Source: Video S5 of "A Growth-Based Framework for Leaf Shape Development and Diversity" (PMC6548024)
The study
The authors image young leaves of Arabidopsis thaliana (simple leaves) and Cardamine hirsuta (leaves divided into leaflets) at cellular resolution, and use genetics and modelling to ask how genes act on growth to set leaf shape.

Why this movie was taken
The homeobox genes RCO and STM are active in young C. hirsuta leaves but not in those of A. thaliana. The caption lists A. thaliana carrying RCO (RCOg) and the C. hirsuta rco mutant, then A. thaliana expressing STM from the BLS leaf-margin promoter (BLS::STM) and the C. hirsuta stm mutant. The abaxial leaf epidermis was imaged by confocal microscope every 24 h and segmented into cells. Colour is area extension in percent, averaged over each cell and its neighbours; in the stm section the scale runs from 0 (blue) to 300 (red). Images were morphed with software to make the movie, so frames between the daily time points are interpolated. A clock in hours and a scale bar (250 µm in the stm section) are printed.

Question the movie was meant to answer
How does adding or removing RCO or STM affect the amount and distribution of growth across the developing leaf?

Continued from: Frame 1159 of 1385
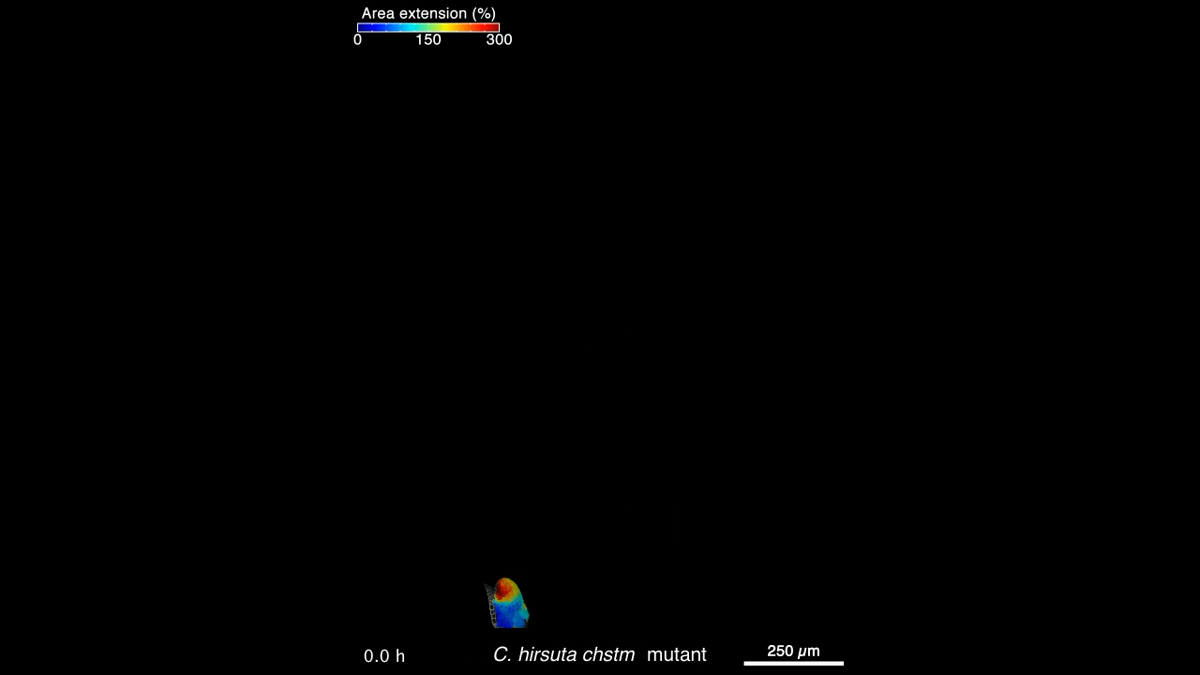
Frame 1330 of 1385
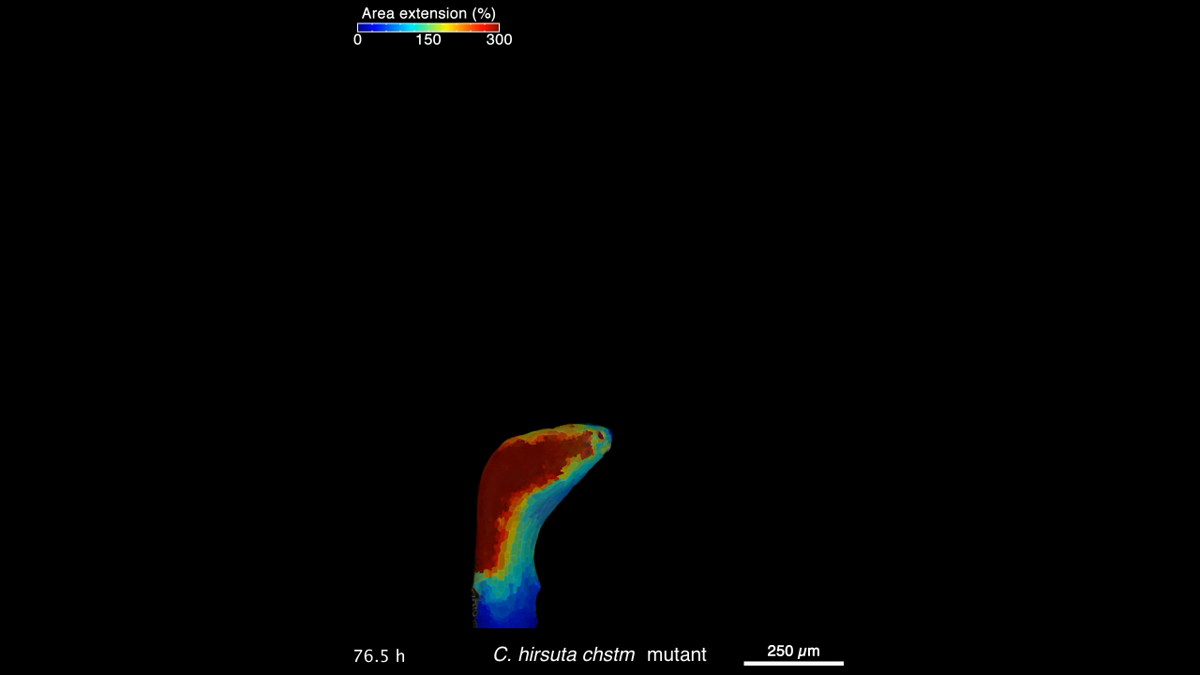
The *stm* mutant leaf is building one continuous blade. Its growth shifts from the distal cap into a long flank zone, which exceeds about 300% by 48 h and by 76.5 h runs from the stalk almost to the tip. The opposite side extends only about 85–130%, and its elongated cells suggest midrib. That imbalance probably helps bend the leaf toward the slow side, as its axis grows from 125 to roughly 600 µm.

The extreme tip slows to about 150% by 48 h and to about 120–150% by 76.5 h, but my expectation that the fast cap would simply slow was too broad: losing STM leaves lamina expansion very strong.

No separate focus divides this flank, and its margin stays smooth. The basal bump quickens to nearly 200% at 24 h, then falls to about 50–65% by 48 h and stays small at the leaf base, which fits a stipule better than a lasting outgrowth. STM may therefore help partition growth into leaflets; without outgrowths, RCO, if still expressed, would have no gaps to deepen.

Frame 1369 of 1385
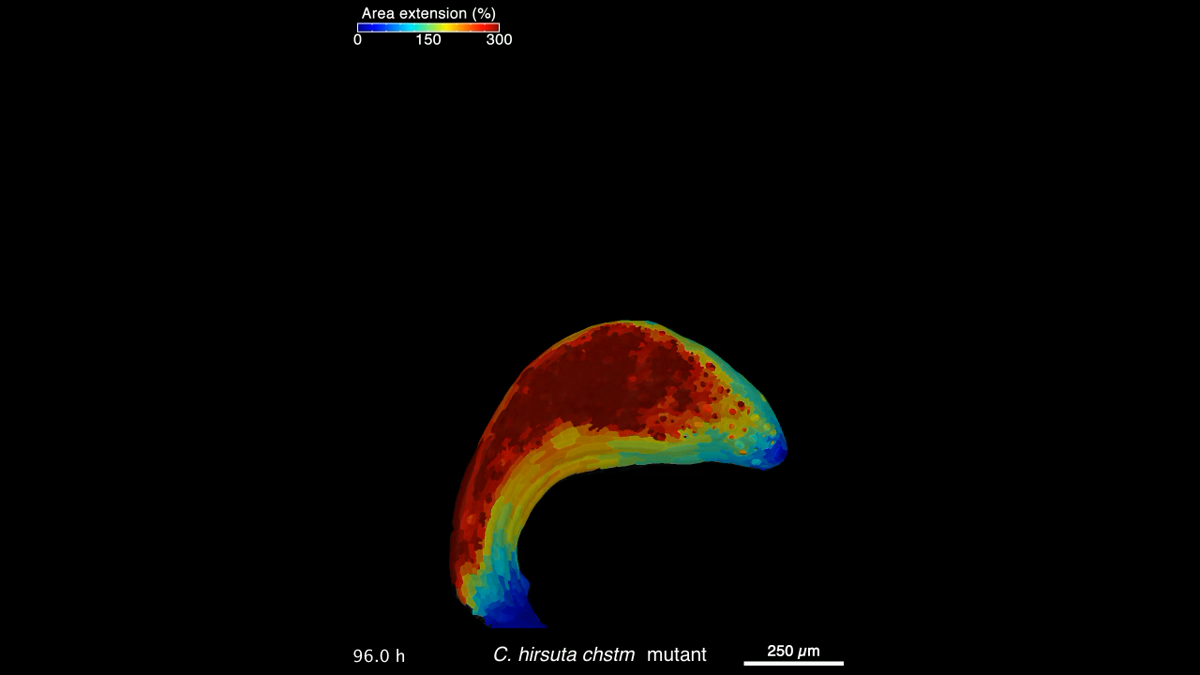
The *stm* mutant leaf is expanding explosively as a single blade while differentiation begins at its tip. Between 76.5 and 96 h its axis roughly doubles, from 600 to about 1,200 µm, and the blade nearly doubles in width. The lamina stays near or above 300%, and the midrib side joins in, with its elongated cells rising to about 150–215% midway along, so the earlier "slow side" reading holds only relative to the lamina. The remaining imbalance probably helps deepen the bend, though arching in depth could add to it.

The tip falls to about 50% or less, and the slowing spreads a short way down. Small fast spots emerge there, probably stomatal-lineage cells expanding after their pavement neighbours.

The margin stays smooth. At 96 h this leaf covers about 0.29 mm², against about 0.11 mm² for the *rco* mutant at the same clock time, despite a similar starting size. This suggests that STM normally holds growth rate down while tissue matures slowly, leaving time for outgrowths. A later starting stage could also contribute.

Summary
The leaf epidermis is a sheet of joined cells, so regional differences in growth rate and duration set leaf shape. All four leaves begin as primordia roughly 85-125 µm long, and in all of them the tip slows ahead of the adjoining lamina, consistent with tip-first differentiation. Each map reports growth over the preceding day.

- RCO-carrying *A. thaliana*: The leaf forms two successive marginal outgrowths, near 52 and 66 h; a third basal growth patch fades without bulging. Its tip slows to about 40-50% by 96 h, and fast growth has retreated toward the base by 144 h.
- *C. hirsuta* *rco* mutant: Foci appear by about 43 h and new bulges later form both tipward of and between the first ones, but the margin between them also grows, leaving one shallowly lobed blade at 129-144 h.
- *A. thaliana* BLS::STM: A focus low on the margin appears by 30-37 h and becomes a rounded lobe. By 144 h the mid-blade still extends about 110-185%, while the tip and base have slowed.
- *C. hirsuta* *stm* mutant: The leaf makes no persistent outgrowth. Its lamina stays near or above 300%, and the smooth, bent blade is about 1,200 µm long by 96 h.

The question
The movie answers this partly, and more fully beside the wild-type leaves in the same study's companion movie. The STM contrast is clearest. Added STM accompanies a distinct lobe and longer, moderate mid-blade growth (frame 1129), about 110-185% at 144 h against about 40-65% in wild type. Losing STM gives fast, almost continuous lamina growth without lobes (frames 1330 and 1369), and by 96 h the leaf covers about 0.29 mm², against about 0.06 mm² in wild type and 0.11 mm² in the *rco* mutant. STM therefore seems to restrain growth rate while prolonging the period when growth can be partitioned.

RCO evidence is more local. Between the first two outgrowths of the *rco* mutant the margin extends about 180% or more at 72-96 h, where the inner end of the wild-type cleft reaches only about 60-130%; this fits loss of local repression. In the RCO-carrying leaf the cleft lagged the outgrowths only early (about 150-200% at 72 h) and was fastest by 123 h (frame 343). Each genotype is one leaf, starting stages may differ, and maps saturate at 300%.

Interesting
1. Sinus growth despite RCO. The sinus was the fastest tissue at 123 h in the RCO-carrying leaf, then slowed. In *A. thaliana* carrying RCO, expression at lobe bases is reported to be transient, unlike in *C. hirsuta* (PMC12165315), so sinus cells may resume growth once RCO fades. Confidence in the pattern is high, in the cause moderate to low. Live imaging of an RCO reporter with unaveraged growth maps, beside wild type, would test this.

2. Recovery away from the margin. In the BLS::STM leaf, the blade interior slowed by 94 h and sped up by 123 h, and the edge lagged behind it; the wild-type blade fell steadily over that time. STM made at the margin may act at a distance, perhaps through cytokinin or protein movement, though a temporary check in one plant could also cause the dip. Confidence in the pattern is moderate, in the cause low. Promoter and cytokinin reporters, more leaves, or STM that cannot move, would help.

3. Late-growing spots. Small fast spots stood out as the surrounding tissue slowed in all four leaves, and also in the wild types. They are probably stomatal-lineage cells that finish expanding after pavement cells. Confidence is moderate. A stomatal-lineage reporter, or a *speechless* mutant lacking that lineage, would test their identity.

